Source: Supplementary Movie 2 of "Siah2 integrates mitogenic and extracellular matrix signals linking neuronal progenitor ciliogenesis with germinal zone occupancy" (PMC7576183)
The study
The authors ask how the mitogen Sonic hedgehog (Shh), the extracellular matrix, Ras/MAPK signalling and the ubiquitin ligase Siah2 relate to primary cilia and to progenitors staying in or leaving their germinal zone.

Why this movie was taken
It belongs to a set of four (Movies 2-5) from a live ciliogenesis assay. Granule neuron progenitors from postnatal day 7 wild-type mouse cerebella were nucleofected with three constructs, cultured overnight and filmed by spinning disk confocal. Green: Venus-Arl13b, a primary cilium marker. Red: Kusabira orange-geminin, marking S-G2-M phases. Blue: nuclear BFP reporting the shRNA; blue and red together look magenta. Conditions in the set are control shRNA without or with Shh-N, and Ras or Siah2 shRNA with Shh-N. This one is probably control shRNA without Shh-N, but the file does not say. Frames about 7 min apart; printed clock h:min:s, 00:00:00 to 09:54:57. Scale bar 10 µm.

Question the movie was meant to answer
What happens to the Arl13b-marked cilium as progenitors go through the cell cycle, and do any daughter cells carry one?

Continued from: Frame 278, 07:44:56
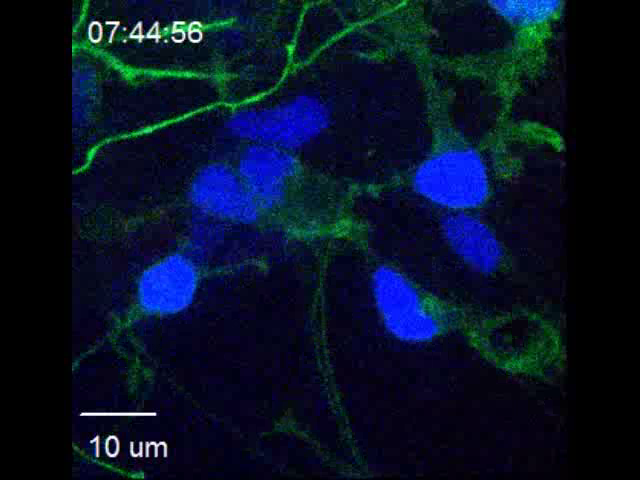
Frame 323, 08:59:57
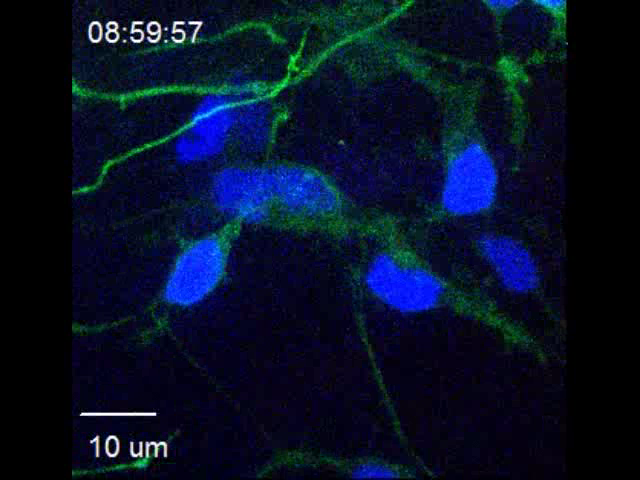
The first migrating cell has not committed to an outward turn. By 08:09:56 its perinuclear Arl13b patch sits in a deep nuclear notch, and it then shifts toward the cluster-facing side. An indented nucleus commonly houses the centrosome and Golgi, so the patch is probably membrane traffic around them. The hollow swelling at its process collapses by 07:54:56, as expected for a growth cone rather than another cell body. The outward process keeps remodelling, spreading at 08:44:56 and thinning again, without drawing the nucleus out.

The bright BFP cell below the cluster does polarise: its new process meets cluster cytoplasm by 08:09:56 and later thickens, while its nucleus elongates along that axis and moves a few micrometres inward. The second migrating cell's nucleus also aligns with its thick front but barely advances.

A dim cluster nucleus slides into adjacent Arl13b-labelled cytoplasm. No visible cell has geminin, and none carries a convincing cilium; the hooked structure near the neurite, about 5 µm long, is probably a branch.

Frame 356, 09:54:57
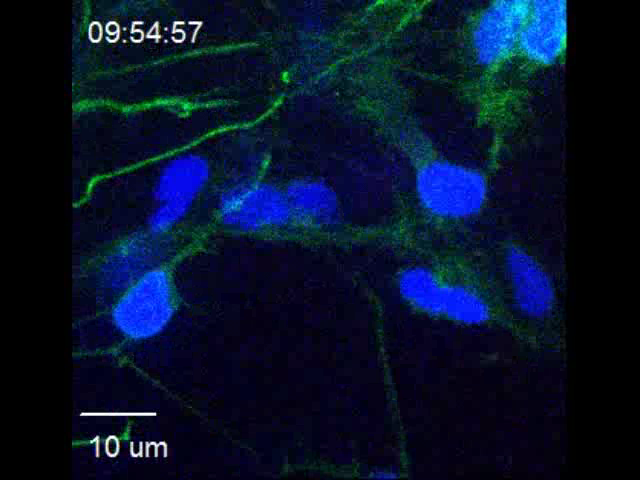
The granule cells disperse further, each moving its nucleus along its own process. The bright BFP cell below the cluster reverses: its nucleus backs away about 8 µm while its inward process stretches and thins. From about 09:04:56 that process runs across the cluster nuclei and lines up with a thread that descends from the neurite, as if the two had met tip to tip; by 09:54:57 its tip stands free of the neurite, so the contact was temporary.

A dim nucleus leaves the cluster after 09:24:56, entering the Arl13b-labelled cytoplasm beside it, with a diffuse Arl13b patch that is probably perinuclear membrane. The first migrating daughter finally carries its nucleus about 5 µm outward. At the field edge, a pair of BFP-positive nuclei advances behind the veil.

Geminin stays absent. The bright dot near the neurite is probably a branch remnant. The two sister daughters of the central progenitor, followed for more than seven hours after anaphase, have shown no convincing cilium and have not regained geminin. That fits loss of cilia in differentiating granule cells, or weak ciliogenesis without Shh, though focus and the uncertain condition limit the conclusion.

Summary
Granule neuron progenitors receive Shh through a primary cilium, which they resorb before mitosis and reassemble afterwards [PMC11670249]. Here geminin reports S-G2-M and Arl13b marks cilia, but also other membranes when overexpressed. At 00:00:00 three progenitors are in S/G2. In two of them geminin spills from the nucleus, marking envelope breakdown, at about 01:00 and 01:50. Each rounds up and begins losing geminin about 20 minutes later, probably through APC/C activity at anaphase, and each yields two BFP-positive nuclei by 02:24:56. Two BFP-poor cells probably divide as well, with a partial geminin drop at about 02:40 and 06:10 and loss by 03:04:56 and 06:29:56, but their daughters cannot be seen.

Both daughters of the central progenitor can be followed to the end. They stay geminin-negative, and their Arl13b appears only as puncta and perinuclear patches. From about 04:10 they extend branched leading processes in different directions and shift their nuclei in steps, often reversing. The cells are more dispersed by 09:54:57, when no visible nucleus has geminin.

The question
The movie answers this partly. In S/G2, rods about 2 µm long, probably cilia, accompany the central cell (00:00:00 to 01:44:56) and the BFP-poor cell (00:00:00 to 02:09:56). The first dims at 01:49:56 as the envelope breaks down and is gone by 01:54:56. The second shrinks to a dot by 02:19:56 and is gone by 02:39:56, as geminin starts to fall. Both fit cilium loss at mitotic entry, though the central rod sometimes lay outside the cell and turning or defocus could mimic loss. A rod over 3 µm long lies beside another geminin-positive cell from 02:49:56 to 03:09:57.

The round Arl13b body passes into one central daughter (02:24:56). A faint rod there at 02:54:56 is replaced by dots at 03:04:56, and neither sister shows a convincing cilium in more than seven hours after anaphase. In another movie of this set, geminin-negative cells seen after a division carry clear rods for hours, so the assay can detect such cilia. The absence here suits weak ciliogenesis without Shh or the start of differentiation, but the condition is unconfirmed, and end-on or out-of-focus cilia could be missed.

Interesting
First, the round Arl13b body persists through mitosis and enters only one daughter (02:09:56 to 02:24:56). It could be retained ciliary membrane that biases which daughter regrows a cilium, or simply an overexpression vesicle. Here the inheriting daughter built no stable rod, and both sisters migrated. I am sure of the unequal inheritance in this one division, but not of its meaning. Labelling centrioles and endogenous Arl13b across many divisions would test it.

Second, migrating nuclei reverse by several micrometres (05:24:57, 09:54:57). Polarity may be unstable in this culture, perhaps because directional cues are missing. I am confident of the reversals, less so of the cause. Imaging the centrosome and actomyosin on patterned matrix, or in slices, would help.

Third, one weakly BFP-positive cell carries a 2 µm rod while geminin-negative (02:34:56 to 03:14:56), then only a spot (about 03:45 to 04:05), then a spot or short rod again (05:14:57 to 07:09:56), while geminin rises from about 05:45. A cilium may persist from G1 into S phase, or even favour S-phase entry. Confidence is low: it is one cell at the field edge, with gaps in the Arl13b signal. Tracking centriole-anchored cilia in wider volumes, then removing cilia in G1, would test both ideas.

